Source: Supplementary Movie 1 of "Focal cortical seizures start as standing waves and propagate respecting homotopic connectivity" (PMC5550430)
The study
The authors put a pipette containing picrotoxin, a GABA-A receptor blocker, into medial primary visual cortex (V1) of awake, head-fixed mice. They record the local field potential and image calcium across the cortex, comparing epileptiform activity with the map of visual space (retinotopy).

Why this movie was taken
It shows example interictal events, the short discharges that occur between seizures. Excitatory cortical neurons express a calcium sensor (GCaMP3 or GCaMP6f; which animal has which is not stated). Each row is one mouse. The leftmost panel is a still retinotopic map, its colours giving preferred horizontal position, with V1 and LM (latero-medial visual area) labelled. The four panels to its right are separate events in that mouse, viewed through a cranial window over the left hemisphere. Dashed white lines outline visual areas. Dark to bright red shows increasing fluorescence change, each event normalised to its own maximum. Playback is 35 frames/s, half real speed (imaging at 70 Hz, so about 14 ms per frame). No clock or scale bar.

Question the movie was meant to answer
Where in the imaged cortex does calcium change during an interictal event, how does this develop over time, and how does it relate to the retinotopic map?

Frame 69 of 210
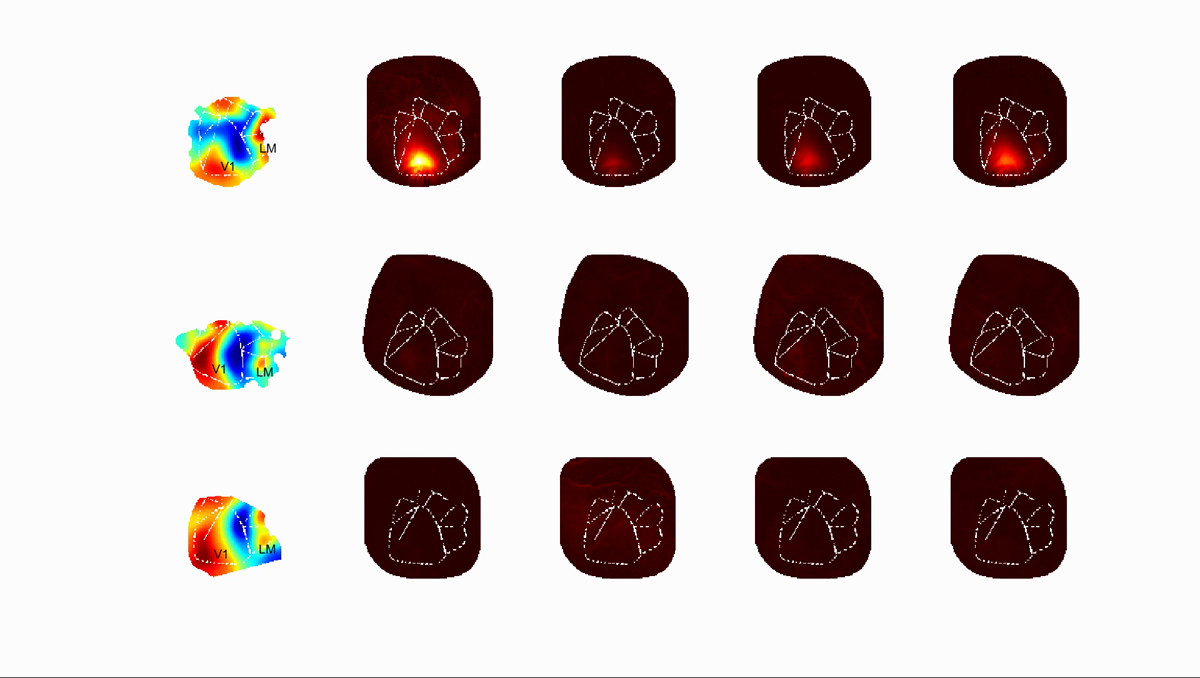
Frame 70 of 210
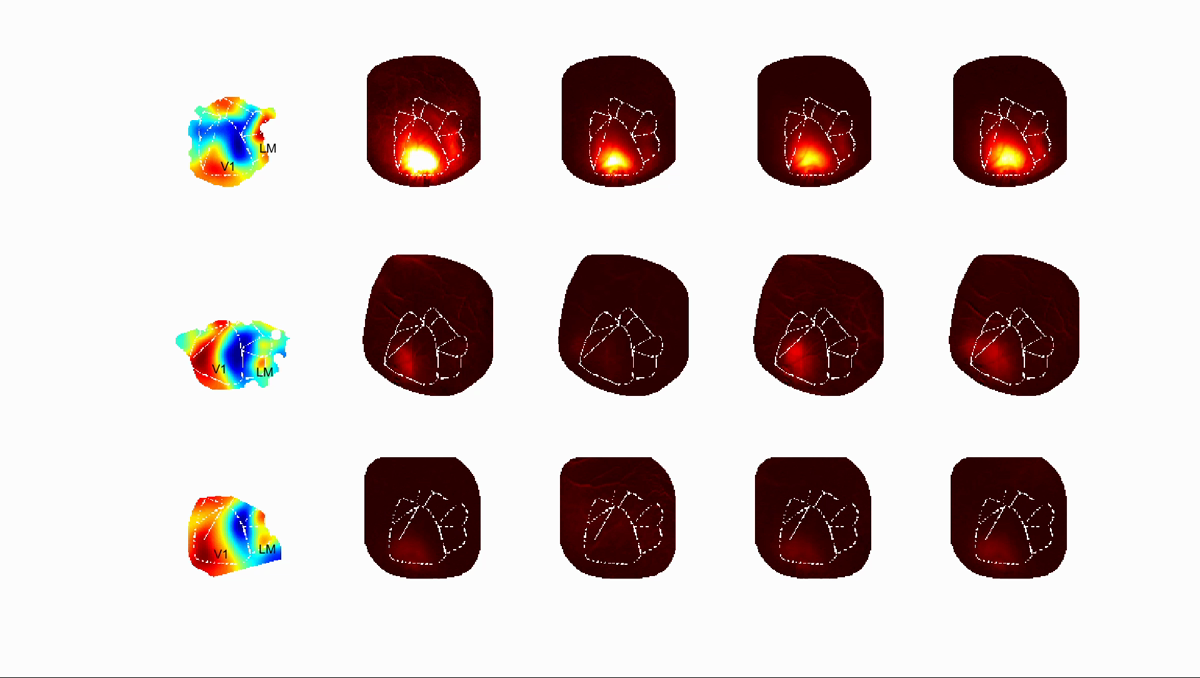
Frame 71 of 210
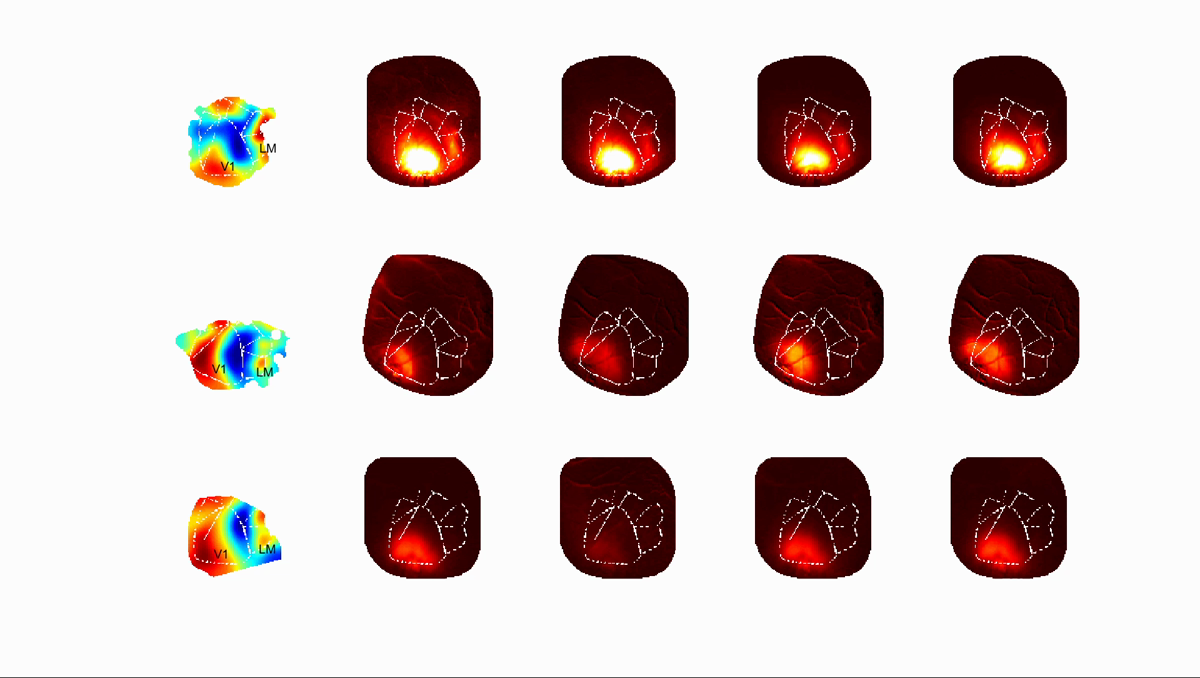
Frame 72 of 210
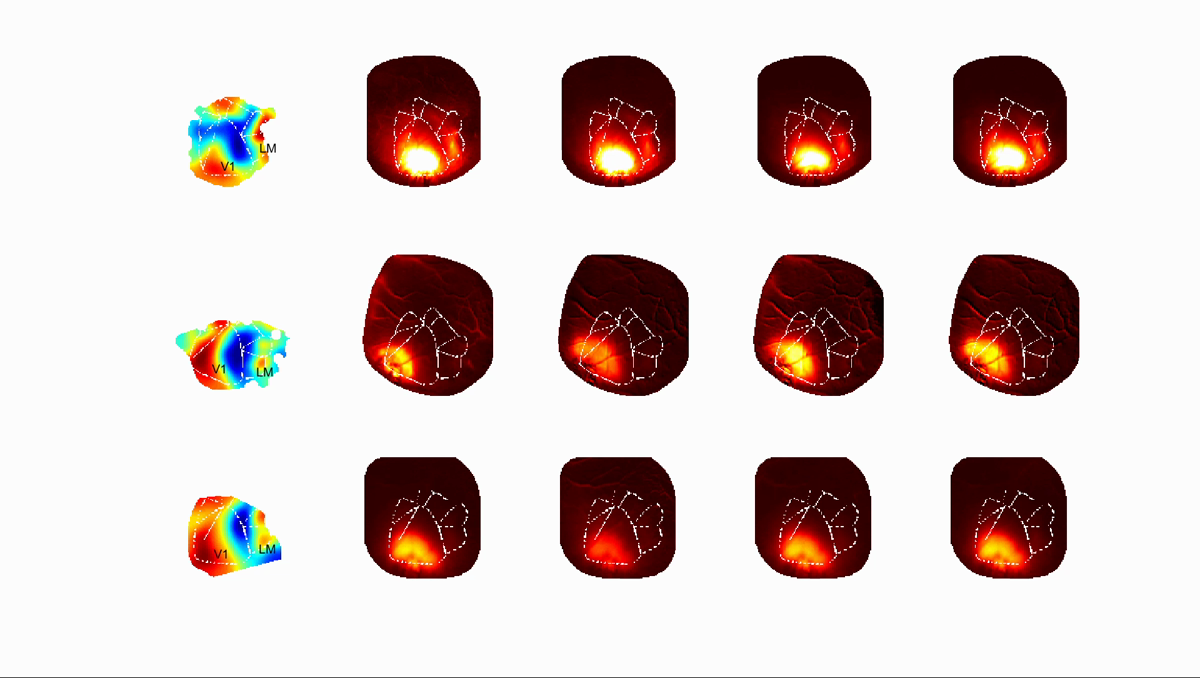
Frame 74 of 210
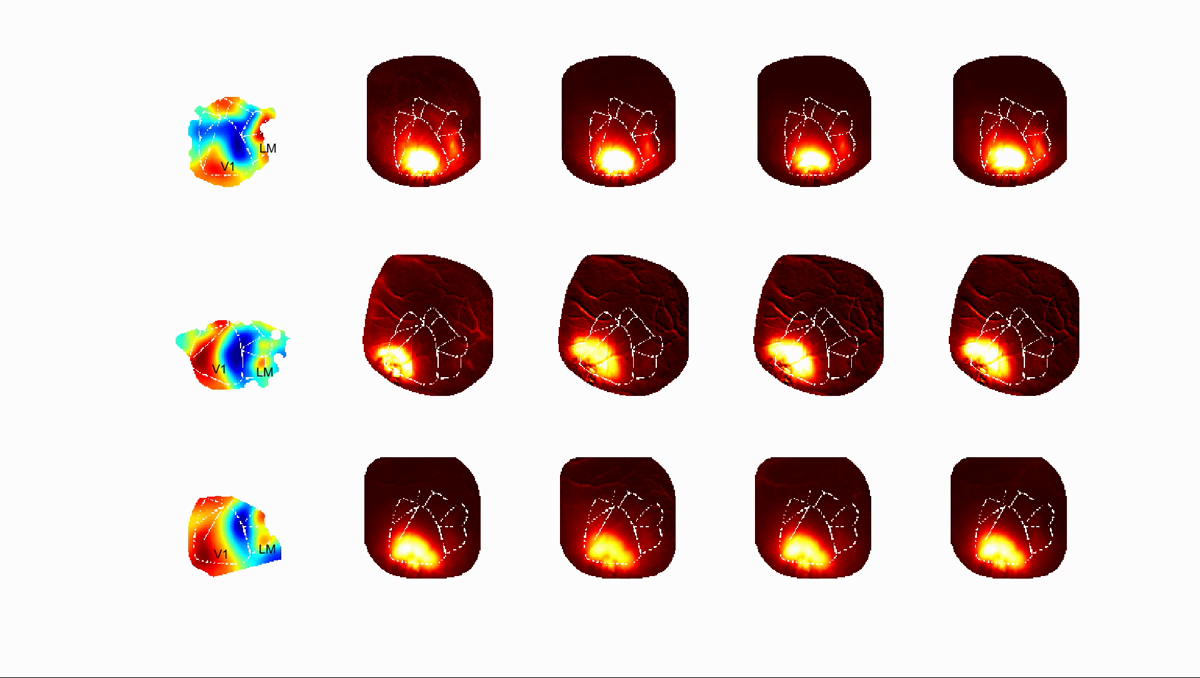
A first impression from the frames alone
A separate LM patch lights with the V1 focus, across dimmer border cortex. Seen: a weaker patch in LM stands out from dimmer cortex at the V1-LM border within about one frame of strong V1 recruitment. It stays in place and fades with V1, in four of four events. Scattered light or purely contiguous spread should fall off steadily with distance, so the gap favours a synaptic route. The retinotopic map places the patch where LM returns to nearly the focus's horizontal position. Inference: matched V1-to-LM axons recruit cortex that presumably still has intact inhibition. Mice two and three show only weak versions.

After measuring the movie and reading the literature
A matched second patch lights in area LM
In one mouse, every drug-induced discharge in the primary visual cortex also lit a second, weaker spot almost at once in the neighbouring area LM, where the map returns to a similar part of the visual field; this is real, but it is a central published result of the source paper.

The untested part comes first: no movie moves the focus, silences an area, records LM spikes or images inhibitory cells, so cause and pathway are not shown.

What is seen is clear in one animal. When picrotoxin disinhibits medial V1 in mouse one, each discharge lights a large V1 focus and a smaller LM patch, with dimmer cortex between. Along the line joining them, brightness falls to 0.25-0.31 and rises to 0.34-0.48 in four of four events; a fifth discharge repeats it. Rays in all directions rebound only toward LM, so neither an optical halo nor simple outward spread suffices. The patch stays in place and half-rises within a third of a frame of unclipped V1 flank. 'Fades with V1' cannot be judged because the focus is clipped.

I also tested the map claim. Panels register on the still map at one fixed offset. The focus and LM patch have similar map colours (differences 0.06-0.15 of the range), while cortex between them is near the opposite end. The match is approximate.

The same patch marks four of four seizure onsets of mouse one in Movie 2, one seizure in Movie 3 and a frame of Movie 4. These are not independent animals. Evidence against a general movie-based claim is plain: mouse three has no separable patch in eight of eight events and seizures, and mouse two has rebounds in several directions, consistent with vessel texture.

The best explanation is long-range synaptic drive between places with similar visual-field preference. The named V1-to-LM axons are likely, but a thalamic relay is not excluded. Intact inhibition in LM is a presumption. Timing does not help, because cortex around the focus rises together. The interpretation is therefore partly supported.

None of it is new. The movie was published for this purpose. The text describes interictal activity as localised in V1 with a smaller LM peak. Figure 1 sets out the prediction; Figure 4 plots the dip and second peak in unclipped dF/F, averages three mice and fits distance times retinotopy. Supplementary Figure 6 tests the match in four mice, and Figure 6 shows delay maps following retinotopy in three mice. The authors state that strength varied between animals, propose feed-forward drive that fails to sustain itself, and name inhibition and a thalamic relay as open.

The small LM lag is the only leftover; it is too indirect to count as a finding.

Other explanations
1. Scatter or contiguous spread alone (~4%): predicts steady fall in all directions; contradicted by the LM-only rebound in mouse one, 4 of 4 events and 4 of 4 seizures. For mouse three's movie panels alone it is not excluded. 2. Blood or vessel absorption making the dip (~4%): no haemodynamic correction in the Methods passages read, so not directly tested. Against: rise within a frame is too fast for blood flow (established knowledge), and the dip is plotted in three mice. Vessel texture does confound mouse two. 3. Thalamic relay or shared subcortical drive as main path (15-20%, a sub-case of the synaptic account): not excluded; named open by the authors. 4. Display clipping (~1%): affects only the focus; dip also in unclipped dF/F. 5. Drug reaching LM (~1%): LM is about 2 mm away, no pressure used; not directly measured.

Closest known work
PMC5550430 (source, opened, text read through Methods): same observation in the same movie and same homotopic synaptic interpretation; it adds unclipped data, more events and mice, and a fitted model. Nothing substantive is left as new. PMC11737237 (opened, selected passages): widefield calcium study of cortical seizure networks including contralateral homotopic nodes, citing the source; differs in areas and uses stimulation and lesions. PMC5967589 (commentary; tried, not in the open collection).

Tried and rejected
Rebound in every direction: no in mouse one. Clipping as cause: no. Moving patch: no, with event 4 late frames uncertain. Timing as proof of a separate route: rejected, sub-frame and shared by border and medial sites. Generalising from the movie to mice two and three: rejected. First map registration failed because it matched an emptied outline, and its values are discarded; a check replaces it. Exact retinotopic match: not shown, focus values differ from LM by 0.06-0.15 of the colour range.

